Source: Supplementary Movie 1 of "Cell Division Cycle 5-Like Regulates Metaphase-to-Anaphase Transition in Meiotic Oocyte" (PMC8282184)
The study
The authors inject Cdc5L siRNA or control siRNA into immature mouse oocytes (germinal vesicle stage, ICR females), hold them in IBMX for 24 h, then release them and study the first meiotic division.

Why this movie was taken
It follows securin, an inhibitor of the cohesin-cutting enzyme separase, in living oocytes. Oocytes were injected with mRNA for securin fused to mCherry (red); red brightness reports the amount of this tagged protein in each oocyte. No DNA or spindle marker is shown. The caption lists (A) control and (B) Cdc5L siRNA oocytes; this file shows one unlabelled field of ten oocytes, probably (A) from the file order, but this is not certain. Spinning disk confocal; clock (h:mm:ss) from 0:00:00 to 17:30:03; whether zero is the release from IBMX is not stated. Scale bar 50 µm.

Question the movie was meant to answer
Does the securin-mCherry signal in each oocyte change over time, when, and how does this relate to any visible change in the oocyte's shape?

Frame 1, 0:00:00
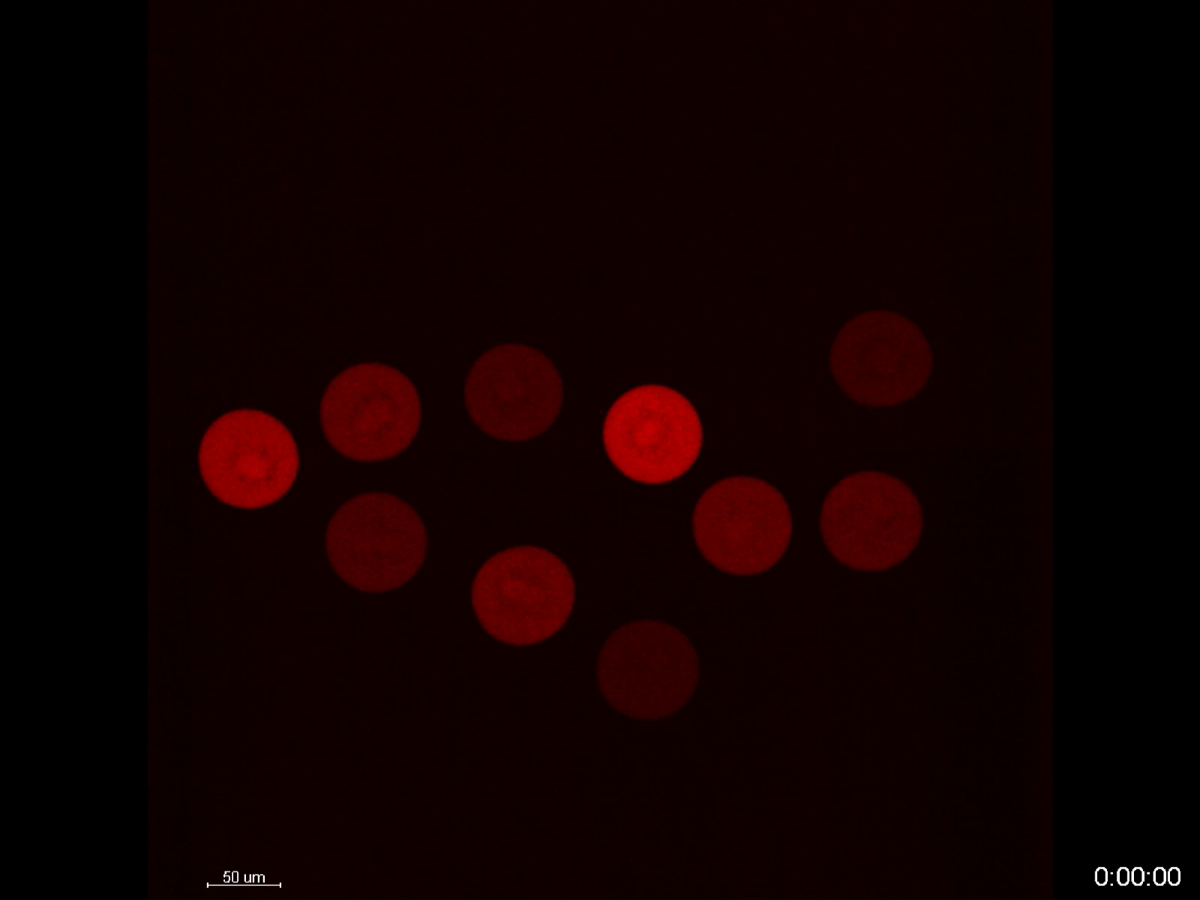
These are ten mouse oocytes, each a single large cell poised in or near the first meiotic division. In such oocytes, homologous chromosomes stay joined because cohesin holds their arms together. Securin and cyclin B1-Cdk1 restrain separase, the protease that cuts cohesin. Once chromosomes are properly attached and the spindle checkpoint is satisfied, APC/C-Cdc20 marks securin and cyclin B1 for destruction. Separase is then freed, homologues part, and the oocyte pinches off a small polar body. Tagged securin is made from injected mRNA, so its level reflects synthesis minus destruction. The experiment asks whether and when that balance tips, and whether shape change follows.

At present every oocyte contains securin-mCherry and is round, with no polar body visible, so none shows sign of having divided. Brightness differs nearly fivefold between cells, probably because they received different mRNA doses, so each is best compared with itself. Several oocytes have a centre roughly 10-20% brighter than the outer cytoplasm, partly ringed by dimmer, mottled cytoplasm, and none shows a clear, sharply bounded nucleus. This probably means the germinal vesicle has broken down and a spindle is forming. Both endogenous and injected securin gather on the meiosis I spindle in other mouse oocytes (PMC8358270), and organelles packed around it would leave less room for securin in the ring. Without a DNA or spindle marker an intact nucleus cannot be ruled out.

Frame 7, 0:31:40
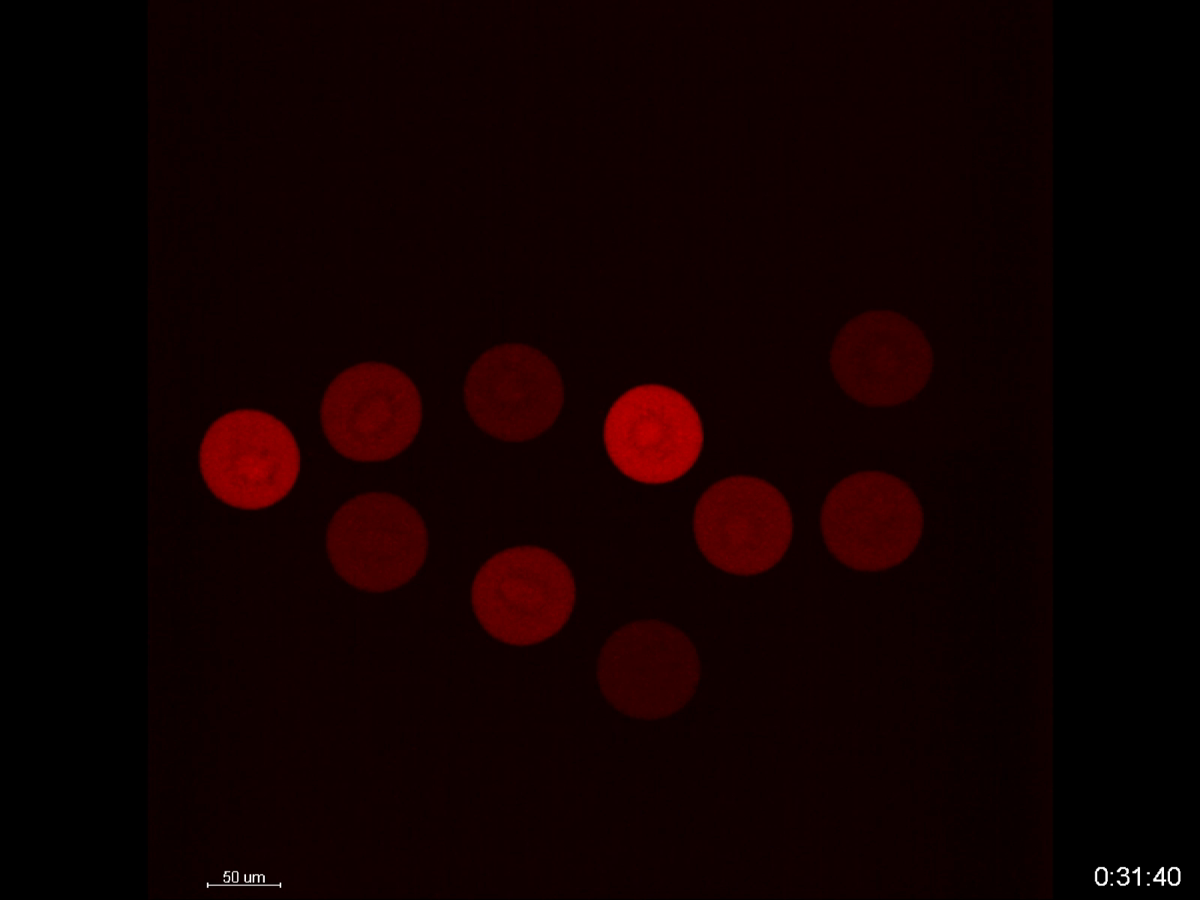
The oocytes are holding securin roughly steady: over about half an hour each keeps close to its starting securin-mCherry brightness, and all ten stay round with no polar body. Synthesis from the injected mRNA and destruction therefore look nearly balanced, or both are slow. There is no sign of the sustained fall expected if APC/C-Cdc20 had become strongly active. That fits oocytes still restraining separase, but stable securin alone does not show that the spindle checkpoint is the cause.

Inside several cells the brighter centre and its dim surround persist, and in two of the moderately bright oocytes this zone is elongated rather than round. A centre that lasts in this form modestly favours a spindle region from which organelles such as mitochondria and ER are largely excluded, surrounded by organelle-rich cytoplasm. Its outline shifts only slightly, which could be slow spindle rearrangement or a small change in focal plane, so I would not read it as spindle migration.

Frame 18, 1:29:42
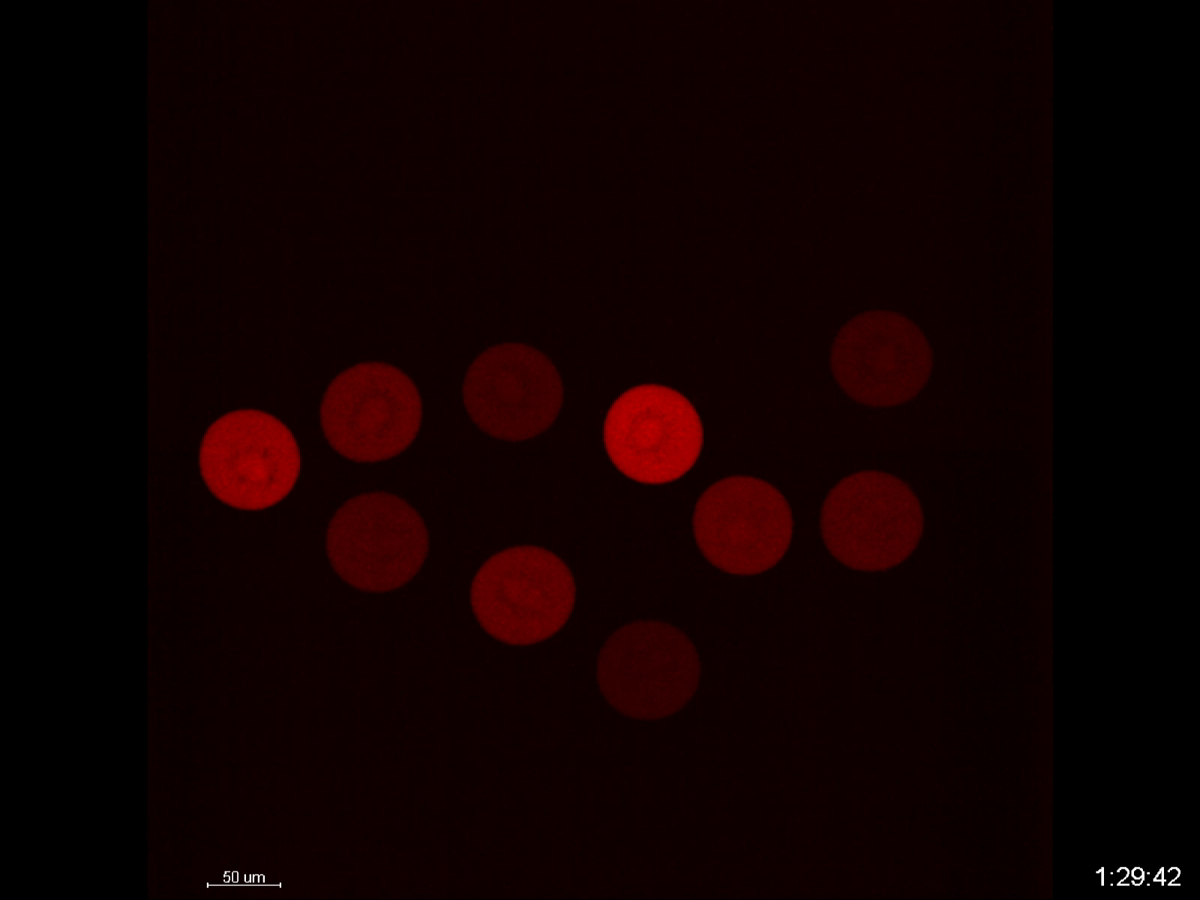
The oocytes remain in the same restrained state. Over this further hour securin-mCherry stays close to its earlier level in every cell, with at most a faint dimming in a few of the brighter ones, and all ten are still round with no polar body. A slight drift of this size could come from destruction marginally outpacing synthesis, or from bleaching, so it does not show that APC/C-Cdc20 has switched on strongly. Once that happens in mouse oocytes, securin typically falls steadily over a few hours before the polar body forms.

The brighter centre with its dimmer surround persists in several oocytes, though in some its outline is softer. It stays roughly in place, so no spindle migration toward the cortex can be read from it. The strongly and weakly expressing cells behave alike so far, so the dose of tagged securin makes no visible difference at this stage.

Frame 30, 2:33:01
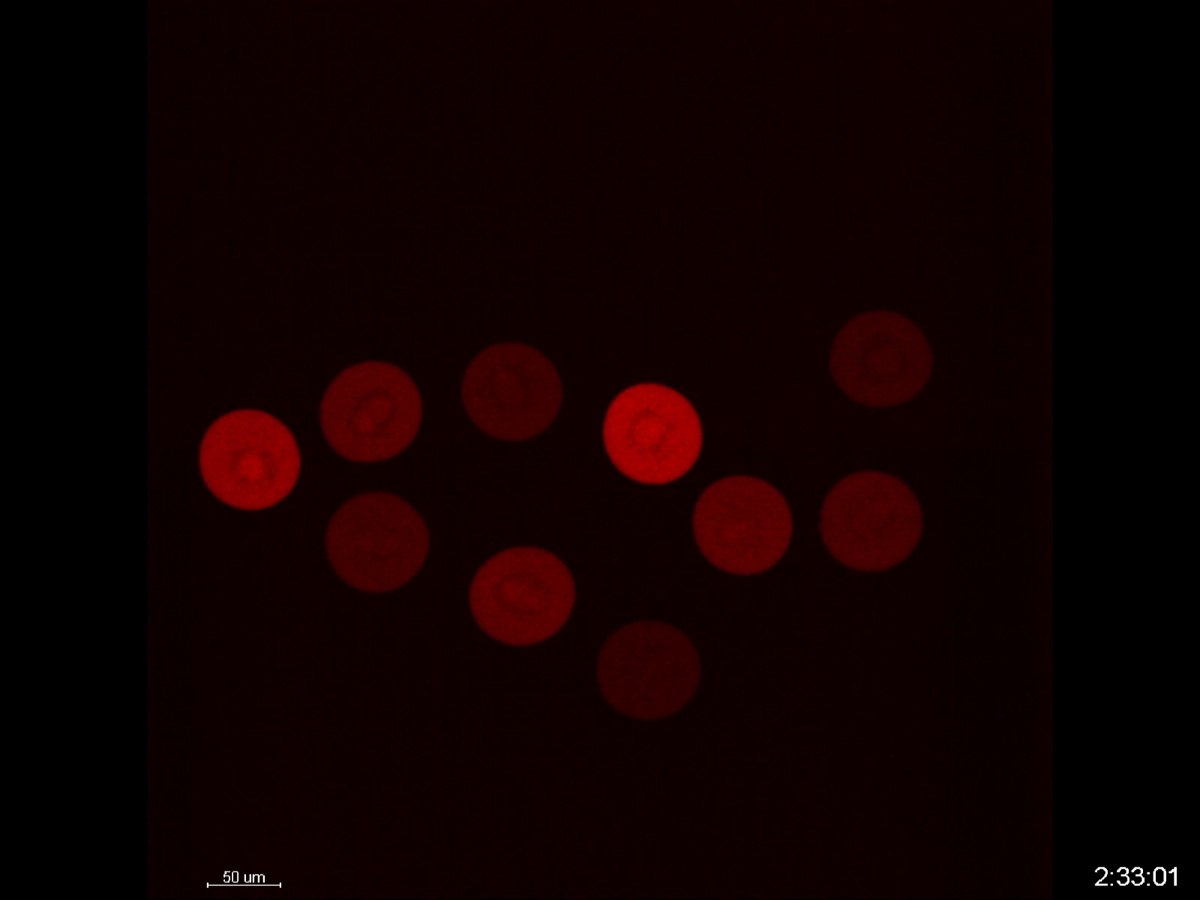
The oocytes still keep securin in place and have not divided: over this hour securin-mCherry stays close to its earlier level in each cell, from the faintest to the brightest, and no oocyte furrows or shows a polar body. Any dimming is too slight to separate from bleaching, so APC/C-Cdc20 activity probably remains low enough for synthesis to offset destruction.

The clearest development is inside the cells. In several oocytes the securin-richer centre is now more distinctly set off by its dimmer surround, and in one moderately bright cell it has become a plainly elongated oval. This is what a forming spindle would produce as it elongates from a ball into a barrel, with mitochondria and ER gathered around it, although a small focal shift could also sharpen the outline. The round centres in other cells may be spindles seen end-on or at an earlier stage. None of these zones moves convincingly toward the cortex.

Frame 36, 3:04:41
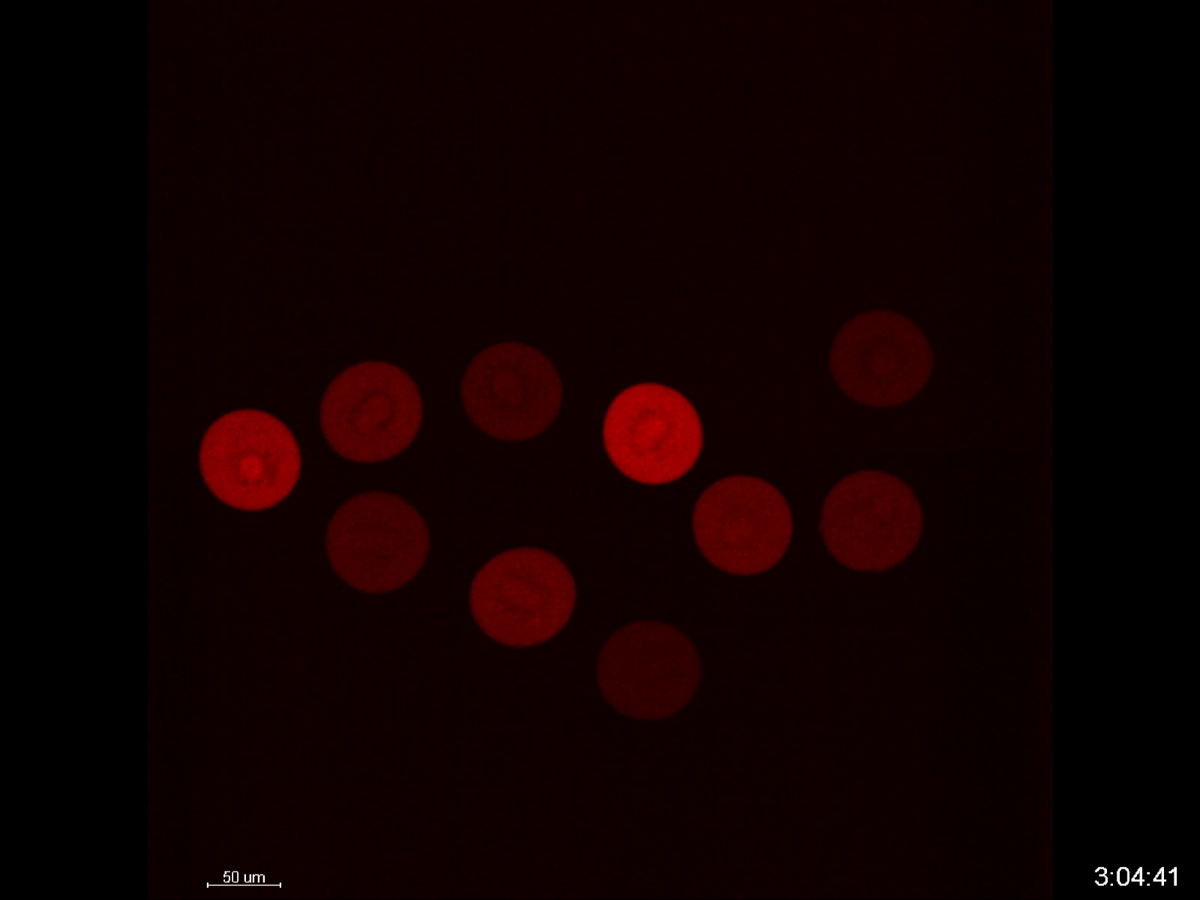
The oocytes continue to hold securin in balance: over another half hour securin-mCherry shows no clear sustained fall in any cell, and all ten remain round, with no furrow or polar body. Strong APC/C-Cdc20 activity is therefore still not evident, whatever the dose of tagged securin.

The presumed spindle regions also persist. The oval zone in the moderately bright cell keeps its long axis and its dim surround, so it behaves as a lasting structure rather than a passing cytoplasmic flow. In one of the two brightest oocytes the securin-rich centre now looks more compact, with a darker, patchier border. That could reflect organelles packing more closely around the spindle, or a spindle tilting so that a narrower part is in the optical section; a small focal change would look similar. No zone moves clearly toward the cortex, so these oocytes probably remain in prometaphase or metaphase I, before spindle migration becomes obvious.

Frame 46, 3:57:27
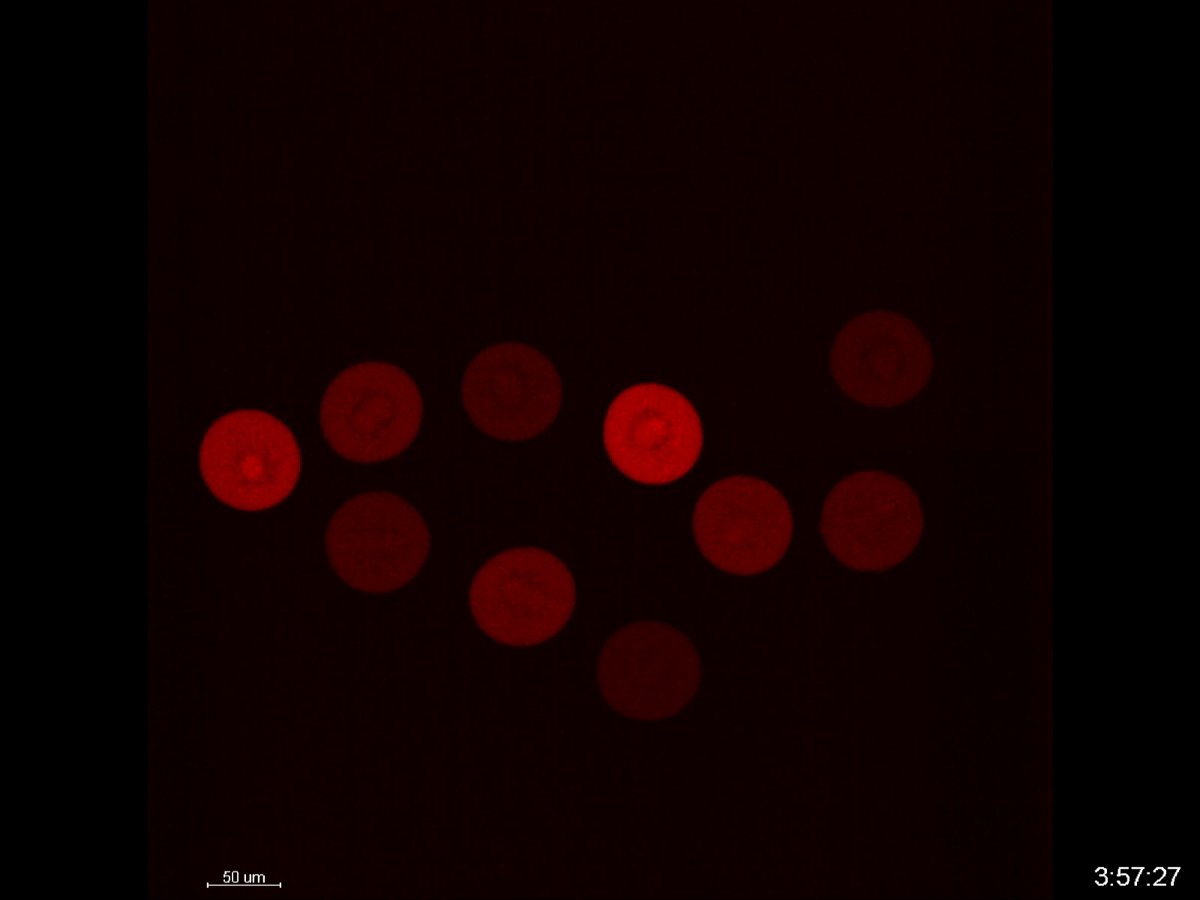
The oocytes are still restraining separase. Over nearly another hour securin-mCherry dims at most slightly in each cell, and all ten stay round with no furrow or polar body. That loss is too small to separate from bleaching, so any APC/C-Cdc20 activity is probably still weak enough for synthesis from the injected mRNA to nearly match it.

The interior is changing more than the total securin. In the two moderately bright oocytes with elongated centres, the oval outline softens, and in one the zone now looks shorter and rounder. In one of the two brightest cells, the securin-rich centre stays compact within its dim, patchy border. A spindle turning partly out of the optical section could shorten its outline, while mitochondria and ER redistributing around it could blur the edge; slight focal drift is also possible. The oval is therefore weaker evidence of a settled barrel shape than I suggested earlier. No centre shifts clearly toward the cortex.

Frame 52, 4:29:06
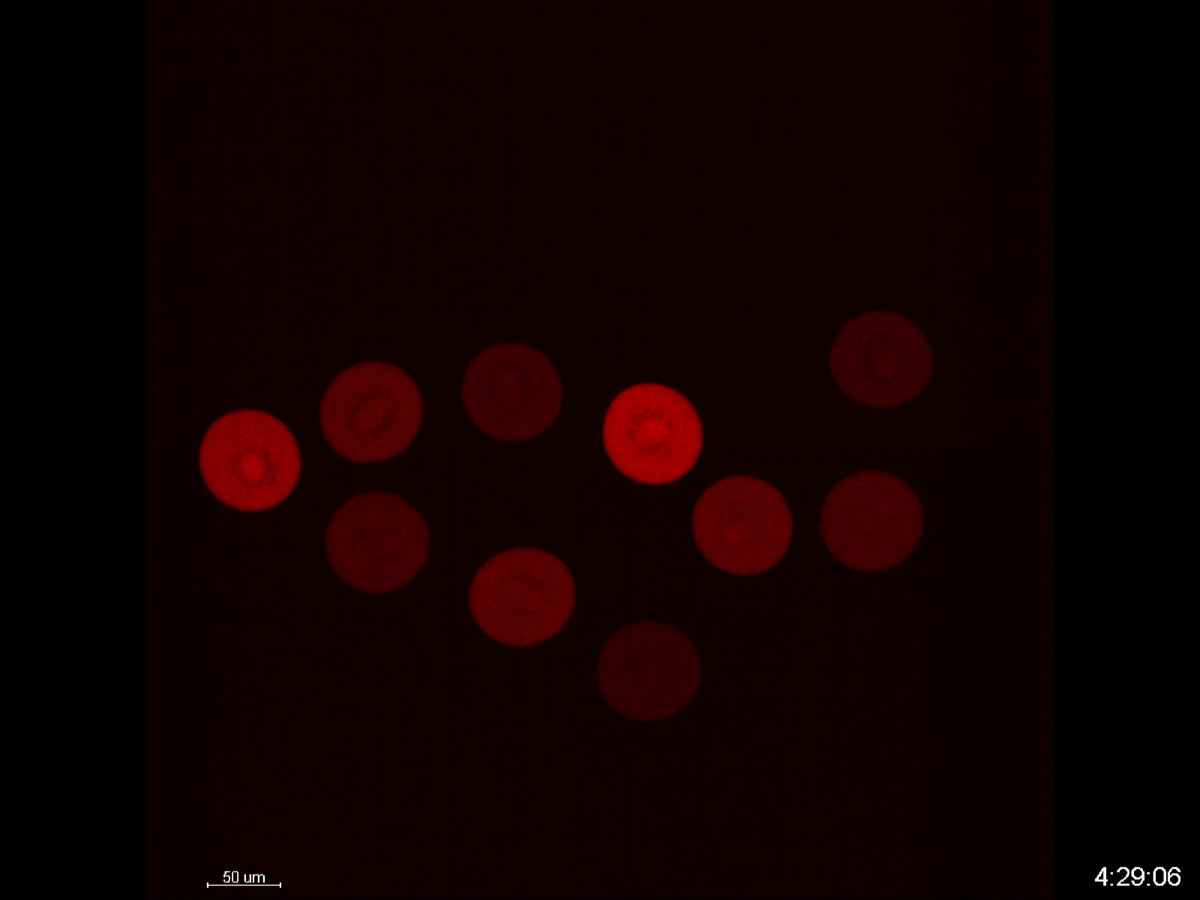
The oocytes still keep securin close to balance, and all ten remain round with no furrow or polar body. One cell deserves watching: the rather weak expresser beside the moderately bright oocyte, below the faint cell at the edge of the group, loses about 5% of its securin-mCherry in this half hour while the others lose about 2% or less. That is too small to call APC/C-Cdc20 activation, but it is more than bleaching takes from its neighbours.

In one moderately bright oocyte, the securin-richer centre is again a clear, tilted oval within a continuous dim rim, with the same orientation as an hour and a half ago. The softening I noted earlier was therefore probably a passing change in focus or tilt, and the case for a lasting, elongated spindle region regains strength. ER and mitochondria layered around the spindle, as described in other mouse oocytes (PMC6959240), would explain the rim, since they leave less room for soluble securin. The other moderately bright cell with an elongated centre stays blurred, while a faint oocyte at the edge of the group shows a clearer rounded centre and rim, so this organisation does not depend on a high securin dose. No centre moves convincingly toward the cortex.

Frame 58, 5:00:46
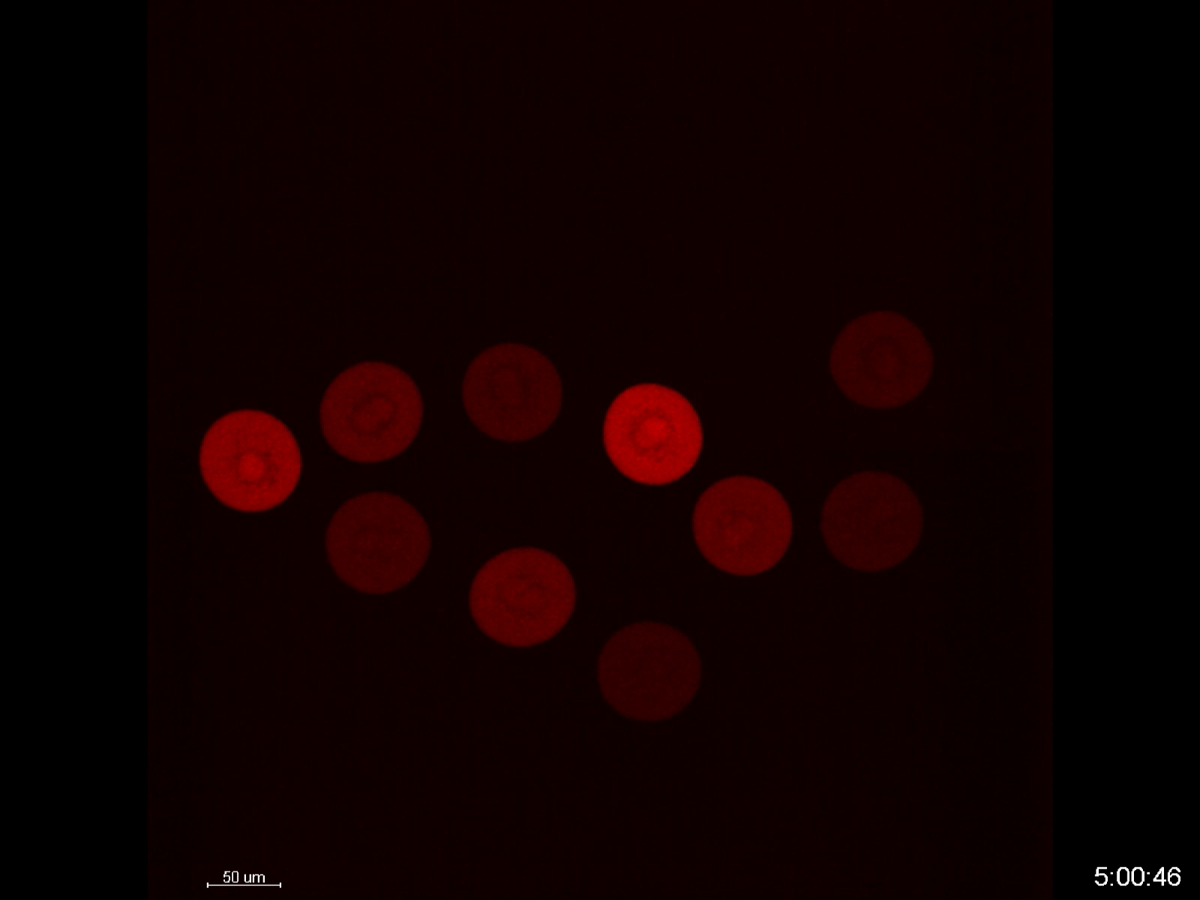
One oocyte now appears to be tipping from securin balance into net destruction. The weakly expressing cell beside the moderately bright oocyte, below the faint cell at the edge of the group, loses securin-mCherry progressively over this half hour and ends clearly dimmer. Its neighbours under the same illumination change much less, and its outline stays the same size, so bleaching or focal drift is an unlikely explanation. Rising APC/C-Cdc20 activity is the probable cause, which would begin to release separase as cyclin B1 also falls; reduced synthesis from the mRNA could contribute. This cell is still round with no polar body, so the securin fall precedes any visible division.

The other nine stay close to balance and undivided, so the oocytes are not synchronous. In one of the two brightest, the securin-rich centre is now a compact zone within a more complete dim rim, consistent with organelles still gathered around a spindle.

